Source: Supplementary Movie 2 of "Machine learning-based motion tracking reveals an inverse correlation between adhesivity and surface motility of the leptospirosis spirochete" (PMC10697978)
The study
The authors film unlabelled Leptospira interrogans, a spirochete about 100-150 nm wide and 5-20 µm long, swimming in medium above, or crawling on, a monolayer of cultured kidney cells (rat NRK or dog MDCK), and develop image processing to follow single bacteria.

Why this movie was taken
It illustrates step 2 of the five-step processing, background subtraction. The raw video was dark-field (40x objective, 5x relay lens, CCD camera, 30 frames per second, 23 °C). For each pixel, a model of brightness over time (Gaussian mixture) is updated with every new frame. White pixels are those classed as foreground, black those classed as background; there is no fluorescent marker. The method is built to pick out moving objects, and anything still for long enough is classed as background. Later clean-up and selection by size and shape are not yet applied. Single panel, no scale bar or clock. Bacterial strain and kidney cell type are not stated for this movie, and many frames in the file are repeats, so real timing is uncertain.

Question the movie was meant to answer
What does background subtraction leave in the image, and how do the remaining white objects look and behave over time?

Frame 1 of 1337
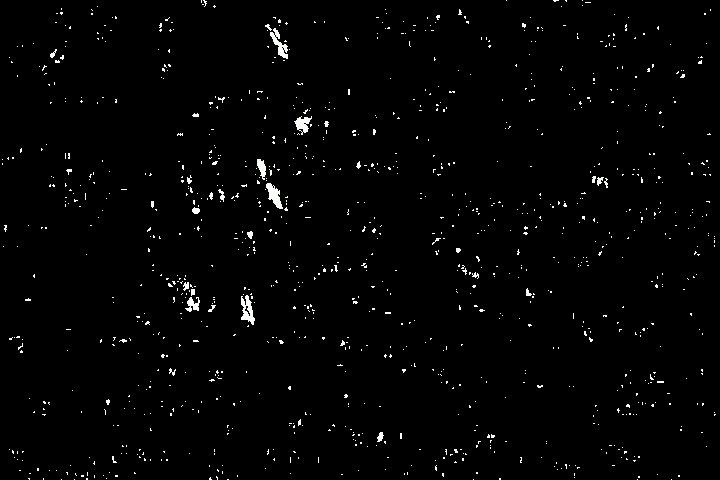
Leptospira are thin spirochetes that move by turning two flagella enclosed in the periplasm, one anchored near each end. In other work, flagellar rotation gyrates the hooked or spiral ends and rolls the coiled cell body, which drives swimming in liquid. On surfaces, the same rolling lets the cell crawl while outer-membrane adhesins bind and release (PMC8837006, PMC7419657). Here the bacteria share a chamber with a kidney epithelial monolayer, the kind of surface they meet in a host's renal tubules. The experiment probes which bacteria are moving, since only a change in scattered light marks a pixel as foreground.

The monolayer is almost entirely absent, so most of its scatter is already being treated as steady background. A handful of compact, elongated objects stand out, and these are probably motile leptospires. Two pieces lie end to end near the centre where the unprocessed recording of the same field shows one curved bacterium, so the second piece is probably ground it has just left. Other leptospires visible in that recording are barely marked, so resting cells are easily missed. Apparent thickness reflects scatter, blur and motion, not the true 100–150 nm width. Rounder or ragged patches may be out-of-focus or tilted bacteria, or shifting material on the kidney cells. The scattered specks are most likely camera noise or slight flicker in cellular scatter. A single frame cannot show direction, speed, or whether a bacterium swims or crawls.

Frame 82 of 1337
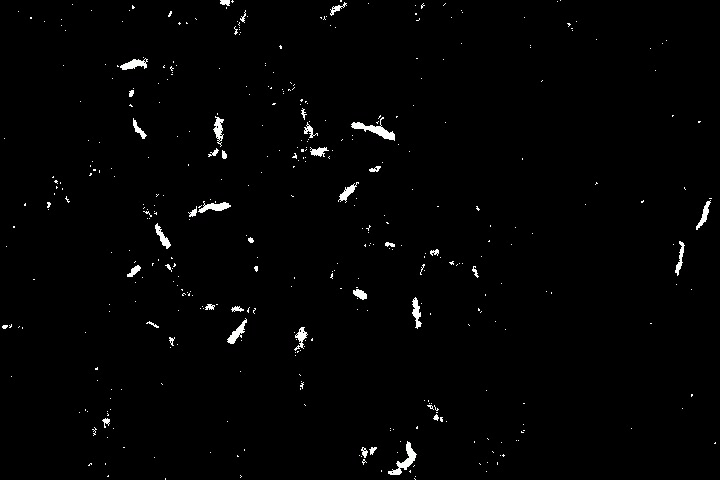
Some leptospires are now clearly motile, and they differ in how far they travel. One rod comes in from the sparser side and moves toward the central group, advancing about a body length between sampled moments, mostly along its long axis and curving gently. That fits propulsion by a rolling helical body and its two periplasmic flagella; sideways drift would be less likely to stay aligned. By frame 82 it is crossing a motionless leptospire that is plain in the unprocessed recording but only patchily marked here. The central rod moves the other way, about two body lengths by frame 28 and then little further before thinning out. It has stopped rather than left focus, because it stays sharp in the unprocessed recording after its outline has gone.

Other cells stay almost in place as broken or paired outlines, probably loosely attached bodies whose ends still wobble. Two slender cells appear late at the far edge, and a strongly curved one may be turning, though overlap could mimic this. Swimming and crawling cannot be told apart from outlines alone; in other work on kidney cells, focal depth separated swimmers from attached cells (PMC7419657), so travellers as sharp as the resting cells are probably crawling.

Most early specks are gone by frame 28, so many probably reflected an untrained background model, more than the camera noise or cellular flicker I proposed.

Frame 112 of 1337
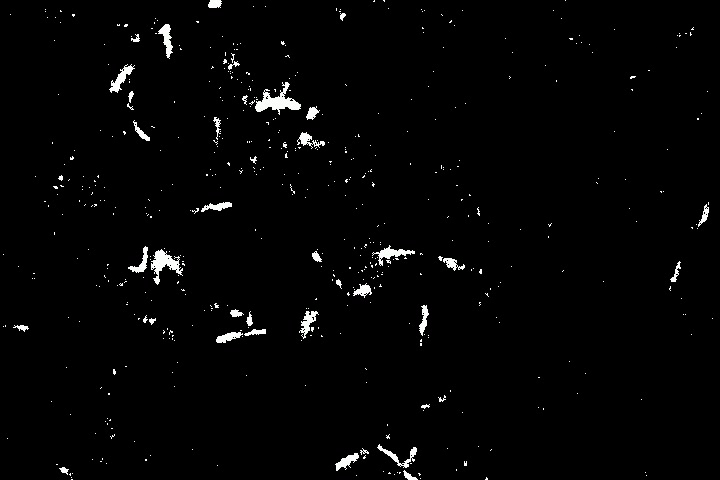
Leptospires now separate into travellers and cells that mainly turn in place. The rod above the centre advances about two body lengths, largely along its axis, as propulsion by a rolling helical body would predict. By frame 112 its front crosses the end of an upright, resting leptospire, which the unprocessed recording shows but the background model has absorbed. The traveller arches over that end as a single, in-focus body, so it probably flexes on contact, although passing slightly above is possible.

Others reorient gradually. One below the centre swings from diagonal to nearly flat while its lower end shifts little, probably because adhesins hold that end while the flagella drive the rest. In the left group, one rod changes tilt and another bends sharply where they meet.

Several cells barely move yet persist, including the two at the far edge, whose outlines shrink; slight wobble probably keeps them from becoming background. A right-of-centre rod turns upright, thins and vanishes, so it may have stilled or left focus. The strongly curved lower "cell" now looks branched, favouring overlap over the turn I suggested.

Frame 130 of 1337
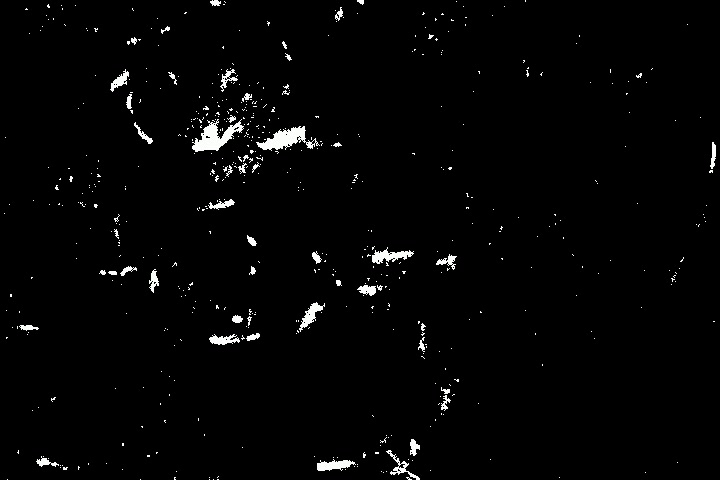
The bowed leptospire above the centre is not halted by its encounter. It loses the bow, tilts diagonally and advances more than a body length along its new axis, so its flagella still drive it forward. It then reaches an upright neighbour and the two outlines merge into a V: contact, or crossing at different depths. Speckle spreads around them, probably from defocused scatter or slight shifting of the kidney-cell surface.

Just to its right, a ragged patch lengthens into a solid rod and creeps the same way, probably a leptospire settling into focus or lying flatter. The diagonal rod below the centre sharpens without travelling. Near the lower edge, another rod flattens and inches along.

Other cells fade: the upright one at upper left shrinks to specks and the left pair separates and thins, consistent with stilling or leaving focus. At the far edge, one outline dissolves as another appears further up, either a relocated cell or a newcomer.

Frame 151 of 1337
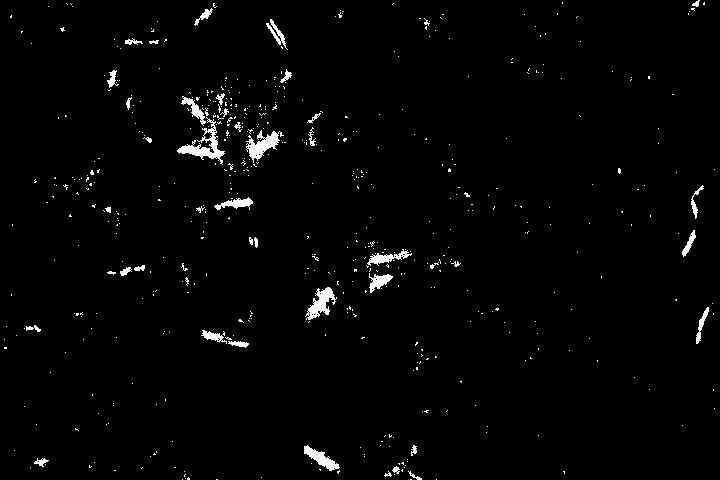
Leptospires are now reversing as well as travelling. The one at the V does not stop there: it runs on past its neighbour in the same direction for about a body length, bowing as it slows, until about frame 142. It then backs up roughly half that distance along its axis and tilts the opposite way, with no visible sign that it turned round. In swimming leptospires, reversals follow changes in rotation of the two end-anchored flagella, which swap the hooked and spiral ends (PMC8837006); that probably happens here, although a tethered body springing back could look similar.

At the far edge, three slender cells are active. The upper and lower ones move down while the faint middle one sharpens and moves up, nearly meeting the upper cell end to end. Opposite headings so close together argue against shared flow. The middle cell's return also makes the earlier "relocated cell" unlikely: the upper one was probably a newcomer.

Elsewhere, the lower-edge rod swings diagonal with little travel, as partial attachment would allow, and two upright outlines right of centre fade.

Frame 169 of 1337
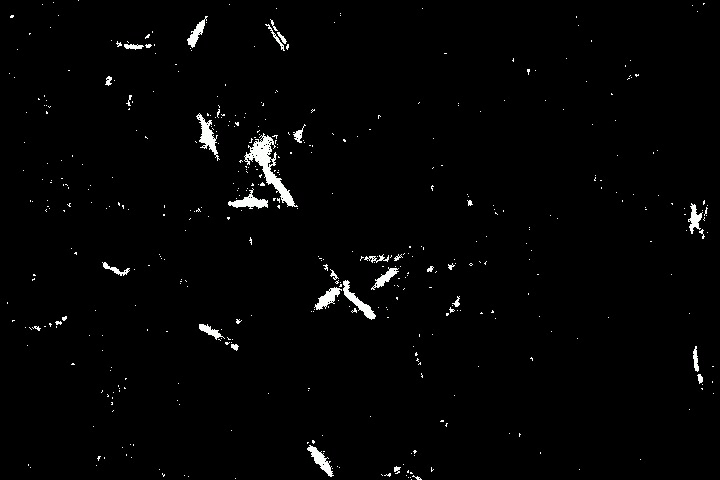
A travelling leptospire changes course here, and a resting one sets off. The rod that had reversed near the V swims along its axis into the ragged neighbour. Around frame 160 its front bends sharply downward, just below the end of the upright resting leptospire, and by 169 the whole body has followed onto the new diagonal, heading for the flat cell below. In the unprocessed recording it stays one sharp body throughout, so this is the same bacterium deflected, with the flagella still pushing it on; the ragged neighbour is only a blurred patch behind it, probably at another depth.

Below the centre, another rod appears around frame 163 and crosses the diagonal cell, which holds its place. It is the leptospire that parked near the centre early in the movie: it stayed sharp and motionless there, hidden as background, and only now resumes. The speckled line behind it marks the spot it vacated. A resting cell has therefore not lost its power to move.

At the far edge, the upper two cells overlap into a persistent X, in contact or at different depths, while the lower cell continues about a body length, turning upright. One left-hand rod bends into a shallow V, consistent with flexing while attached.

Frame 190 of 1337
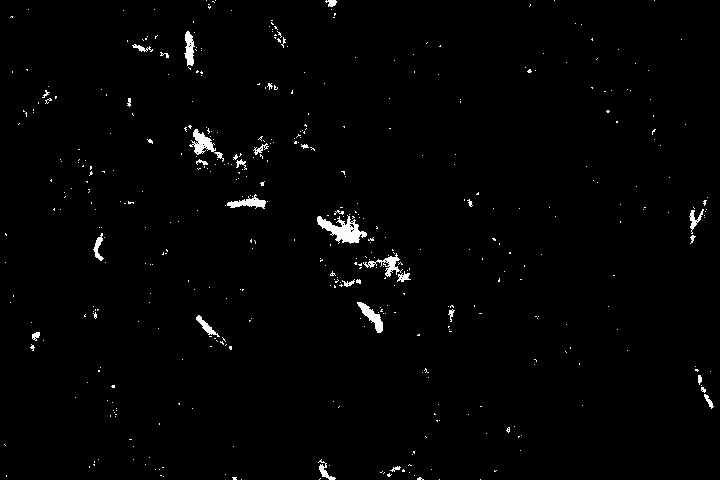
The deflected leptospire pulls clear of its ragged neighbour, so the encounter did not trap it. It passes the end of the flat cell, then between frames 179 and 183 swings to a shallower heading, covering about one and a half body lengths in all. Its leading end looks broad and speckled by frame 187, but the body stays slender and sharp in the unprocessed recording; the breadth probably comes from blurred scatter of an out-of-focus body nearby. The ragged patch stays behind and fades.

The crosser below the centre advances only briefly. By frame 176 its front end is hooked, and it then stays put, as if that end had attached or met resistance. The cell it crossed breaks up, and the neighbour to its right turns upright and becomes ragged; both are blurred in the unprocessed recording, so they probably lie above or below the travellers.

On the left, the V-shaped cell straightens and then forms an upright arc within a few frames, sliding over half a body length toward one end as it does so. Flexing combined with travel explains that better than a fixed pivot. The far-edge lower cell keeps creeping downward.

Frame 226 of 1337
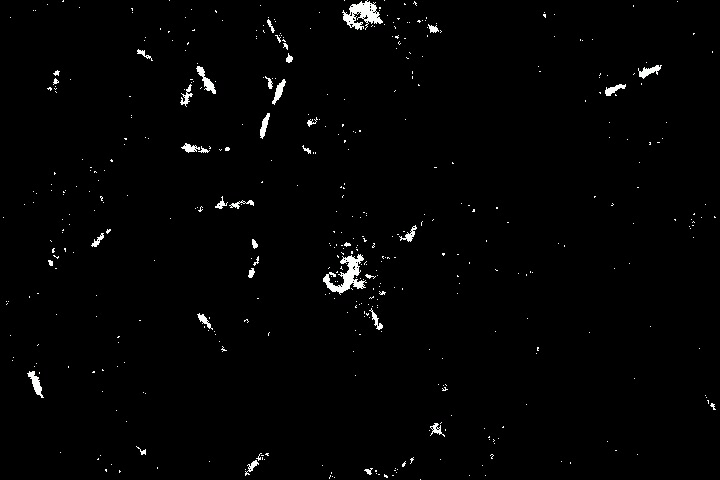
The central traveller stalls and then backs into a tight bend. It flattens to horizontal and advances about half a body length by frame 202, then holds its place until about 214, as if it had attached or met resistance. By frame 220 its rear half is curling back and down, and by 226 the body is a U lying behind and below the stall. The unprocessed recording shows this as one slender, in-focus cell, so the compact mass is true bending of a flexible body, probably driven by flagella pushing against a held or blocked part. A ring-like patch near the upper margin is diffuse instead, which favours an out-of-focus bacterium there.

Several end-to-end pairs emerge, most clearly above the centre and at the far upper right. Each is one leptospire that has just left a long resting place: the unprocessed recording shows a bacterium at one member and only darkened, empty ground at the other, because the model had learned the resting cell as background.

Elsewhere, a lower-left cell sharpens and moves about a body length, and the upper-left upright rod creeps on as it tilts. The left arc swings to the opposite diagonal with little travel. The flat cell fragments in place while staying visible in the unprocessed recording, so it has stilled, and the far-edge X fades.

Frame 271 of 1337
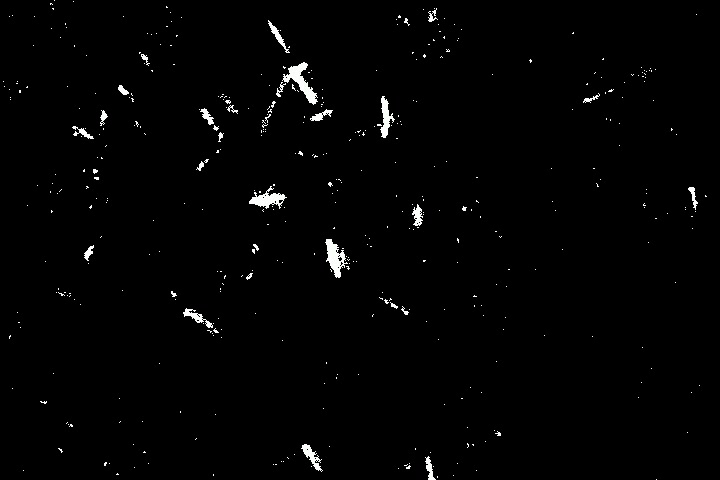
The central leptospire recovers and swims away. Its hook straightens into a rod by frame 241, swings upright by 249, then keeps climbing, covering about four body lengths with the largest advances before 249. Flagellar propulsion therefore survived the stall and the sharp bend, as would fit release from a temporary attachment or obstruction. A second rod just below creeps more slowly to the upper left: it is the crosser that had stopped with a hooked front, now moving back from its resting place.

The ragged neighbour turns upright as the swimmer passes but barely travels; it is blurred in the unprocessed recording, so it probably lies at another depth.

In the pair above the centre, the lower member is the vacated position, which dims to a speckled line by 271 as the model relearns empty ground, while the upper member is the bacterium itself. A thick rod now slants across that upper cell, sharp in its own right in the unprocessed recording, so a second leptospire is crossing it. To the left, the long-static flat cell sets off between about frames 262 and 268 and becomes the broad rod farther right, so its stillness was a pause.

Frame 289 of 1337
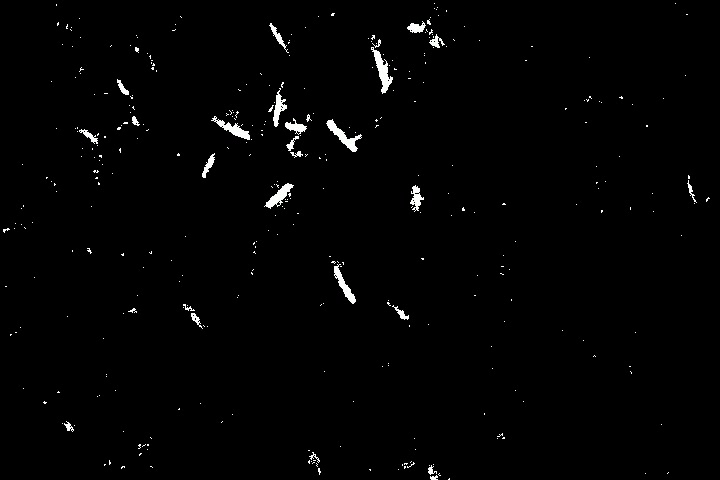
Reversal becomes clearer here. The second central leptospire, the one creeping to the upper left, keeps edging that way until about frame 280, then backs down along its axis by almost a body length by 289. It keeps its orientation, with no U-turn, and its retreat is faster than its approach. A changed combination of flagellar rotation at the two ends probably drives this, although it is heading back toward the place where it had rested, so a pull from that side cannot yet be excluded.

The thick rod above the centre pulls away from its partner and advances more than a body length. The partner backs the other way along the curved speckled line, returning to the resting place it had vacated, which confirms that two cells had overlapped. The earlier central swimmer still climbs, but only about one body length, slower than before.

The formerly flat cell left of centre turns from flat to diagonal while advancing over half a body length, then begins to back up by 289, so it is travelling and not pivoting on an attachment. Above it, a hooked body appears by 286, then breaks up, perhaps a bent or tilted cell, or two overlapping.

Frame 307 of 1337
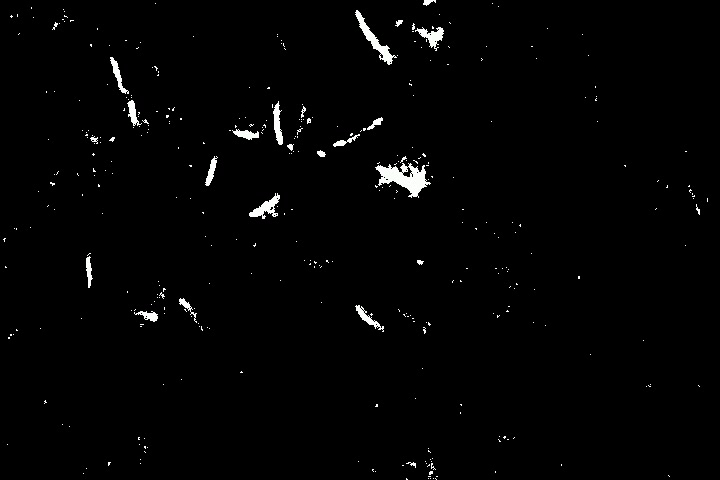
Leptospires keep swimming past one another. The rod that had pulled away from its partner above the centre advances well over a body length along its axis and meets the ragged upright neighbour by frame 301. The outlines then fuse into a broad, speckled mass, but in the unprocessed recording the traveller stays sharp while the neighbour is blurred, so they probably overlap at different depths. Where the traveller had passed, a resting leptospire that had gone unmarked for most of the movie starts to slide away, and its outline appears by 307 as a slender, beaded rod slanting the other way.

The reversing central leptospire backs away for about another body length and slows after 301, close to where it had rested before. A retreat of about two body lengths is long for elastic rebound and favours flagellar reversal. The cell left of centre backs up too, more slowly, as its tilt flattens.

The climbing swimmer shortens and broadens around 298, then lengthens and tilts, probably tipping out of the focal plane and back. At upper left, a kinked cell slides upward from its resting place; the lower of the two end-to-end rods there is mostly ground it has left. A slender upright rod emerges at far left by 298 and holds its place, while the top rod fades.

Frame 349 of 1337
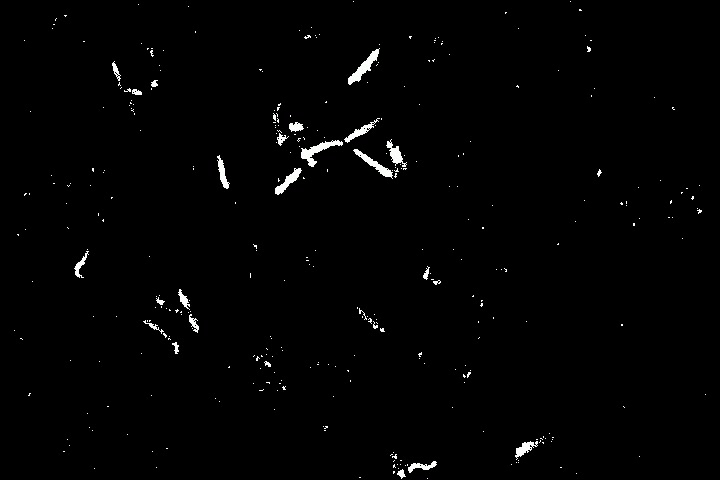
A leptospire reverses a second time. The cell left of centre, which had turned back near frame 286, creeps away until about 321, then returns along its axis by about a body length, steepening as it goes, and stops around 342 beside a neighbour. Repeated reversal with no U-turn again points to switched flagellar rotation. The central reversing cell, by contrast, parks at its old resting place and fades while remaining visible in the unprocessed recording.

At the far left, the slender cell bends into a horseshoe by 321 and partly reopens by 349 with almost no travel. A pinned, flexible body flexed by its own flagella could do this; its outline stays thin and sharp, so tilting out of focus is less likely.

The fused mass resolves into two cells lying close together, so they did not merge. The climbing swimmer exits at the top while a newcomer enters there and descends.

The beaded rod becomes an end-to-end pair, but only its lower member is a bacterium: it slides about a body length into place by 321, while the fixed upper member is the darkened spot it left, and fades as the model relearns it.

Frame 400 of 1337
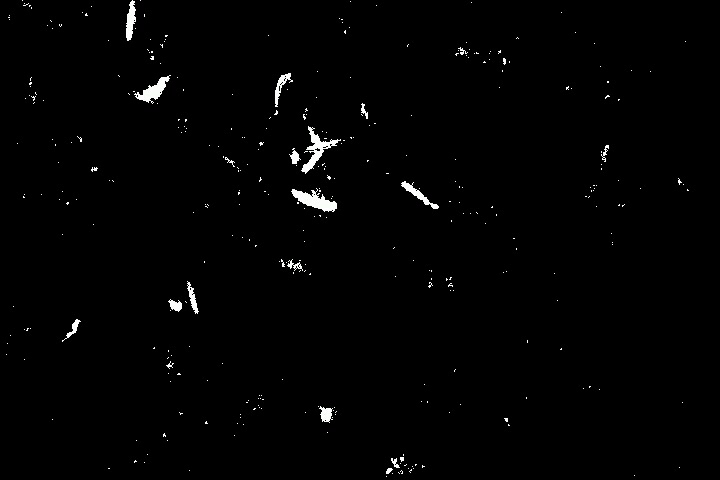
Leptospires keep reversing. The rod right of centre leaves its upright neighbour, glides nearly two body lengths along its axis, slowing to a turn around frame 388, then backs up over half a length by 400. Its tilt is unchanged, so switched flagellar rotation again fits best.

The newcomer from the top swims steadily into the central group. From about 379 its front bends sharply downward and the rest of the body follows the curve. By frame 391 its outline has fused with that of the left-of-centre rod, which had been backing away and has just turned back. Followed closely, the two do not exchange paths: the newcomer sweeps on below and flattens by 400, while the other continues upward and begins to cross the resting cell. A flexible body steered around near neighbours is a likely reading, though contact itself is not resolved.

The horseshoe cell at far left straightens by frame 366 and travels downward, so any attachment was temporary.

Elsewhere, a round patch below the centre condenses without travelling, perhaps a bacterium tipped end-on. An upright rod appears abruptly at right by 357, stays put and fades, consistent with stilling.

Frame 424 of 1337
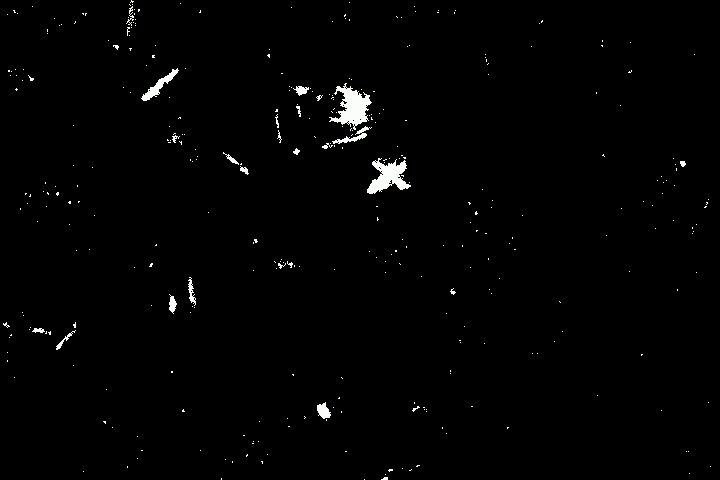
The leptospire that had dropped below the central group changes heading and sets off again. Between frames 400 and 408 it bows and swings from a downward to an upward slant, then travels along its new axis, covering about one and a half body lengths in all. A flexible body steered by gyrating ends could turn this way, though drag on a nearby surface could help. Meanwhile, the rod to its right keeps backing up by most of a length with its tilt unchanged, strengthening the case for flagellar reversal. The two meet near frame 420 and cross as an X by 424, touching or passing at different depths.

The diagonal cell above continues upward, as I suggested, and meets a short rod around 412. By 424 a broad, ragged mass remains, probably overlapping or out-of-focus bodies. The hooked cell to its left straightens and slides down by 412, then stays thin and nearly still. At upper left, a bent cell straightens with little travel, while the upright rod above fades in place, consistent with stilling.

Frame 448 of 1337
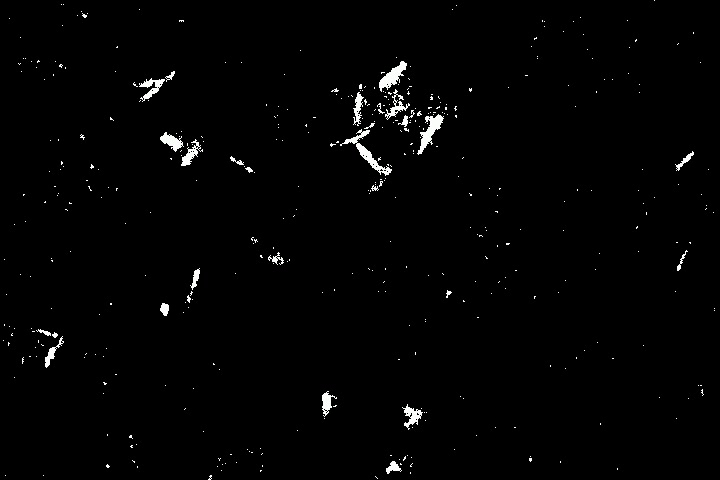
The crossing leptospires do not trap each other. The one travelling up and to the right opens the X into a V by frame 432, clears its neighbour by 440 and keeps steepening, covering a little over a body length. The other continues backing the opposite way by about half a length, so both keep propelling themselves and any contact was brief. A faint tail at the crossing's lower end is added, blurred scatter in the unprocessed recording, probably another bacterium out of focus.

The ragged mass above also resolves into bodies, supporting overlap: a thick rod climbs away, while a bent outline beside it straightens upright by 444 with little travel. The bend may be flexure around an attachment, or two overlapping cells. The thin rod below them stays put; it is the leptospire that slid here earlier and parked, still sharp in the unprocessed recording while its outline thins.

At the far edge, one slender leptospire descends about a body length, while a compact spot above it opens through a horseshoe into a straight rod by 448, so that cell was curled up and uncurled. Near upper left, another spot broadens into two short bodies, probably cells tipping flat or entering focus.

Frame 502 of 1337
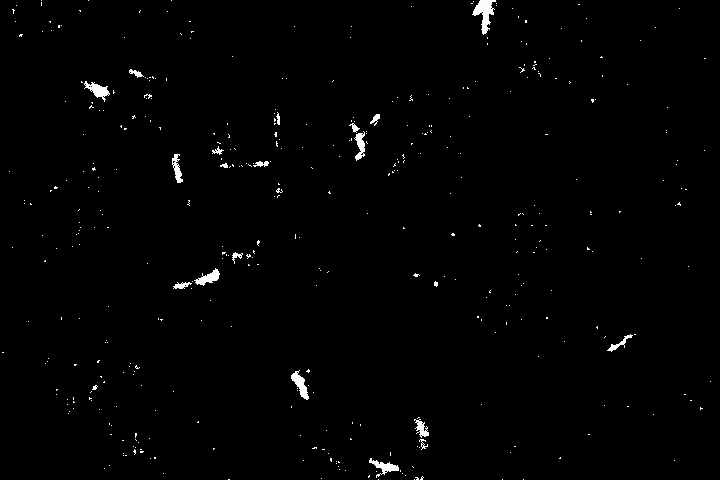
The leptospires are dispersing from the central group under their own propulsion. Two thick rods keep climbing toward the upper edge, one covering about two body lengths and the other nearly three. They converge there, their outlines joining into an arrowhead by frame 502, from contact or from crossing at different depths. Meanwhile, the slender far-edge cell travels steadily down and inward for about three body lengths, flattening as it curves. These opposed headings argue against shared flow. Speckle fades where the climbers had been; it was extra, diffuse brightness in the unprocessed recording and not the darkening left by a departed cell, so out-of-focus scatter explains it best.

The backing cell covers about half a length, steepening until around frame 475, then stalls where it crosses the parked leptospire, seen here only as a thin rod. Both are sharp in the unprocessed recording, so they lie at similar depth and the parked body may be obstructing it, though attachment is possible.

Elsewhere, the left-centre rod swings from upright to nearly flat while its middle barely shifts, and an upper-left cell tilts and rights itself with little travel, as partial attachment would allow. The lower-centre rod tilts, creeps under a length and steepens again. The far-left bent cell fades, probably stilled or out of focus.

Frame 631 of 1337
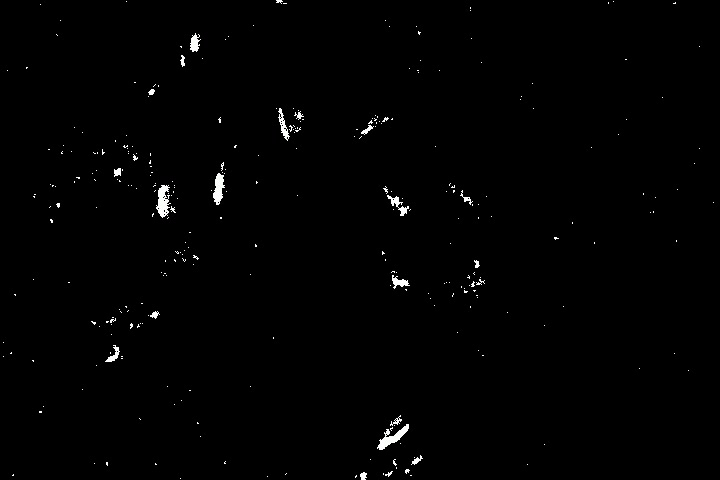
Several speeds of leptospire movement now show side by side. The slender far-edge cell swims on inward for about seven body lengths, speeding up until about frame 588 while it flattens, then steepening and slowing as it nears bodies at the lower edge. Flagellar propulsion aligned with the body explains the run; the slowing could be surface drag or contact. A left-centre rod instead edges downward by only about one length, as slow crawling might look.

Near it, another rod swings from almost flat to upright between frames 567 and 631. Its right-hand end shifts little while the other sweeps an arc, as tethering at one end would allow. In the unprocessed recording, however, that quieter end joins a fainter limb, so the outline may be part of a bent body or of two cells, and the support for a tether is weak.

From the central crossing, a thick rod runs down by over three lengths until 545, then holds and thins. It is the stalled backing cell, because the parked cell it had crossed stays behind; its stall was temporary, and it leaves the opposite way from its arrival, another reversal. It remains sharp in the unprocessed recording as its outline thins, so it has stopped.

At lower left, a slender cell slides about half a length and curls into a hook. The two climbers have left the field.

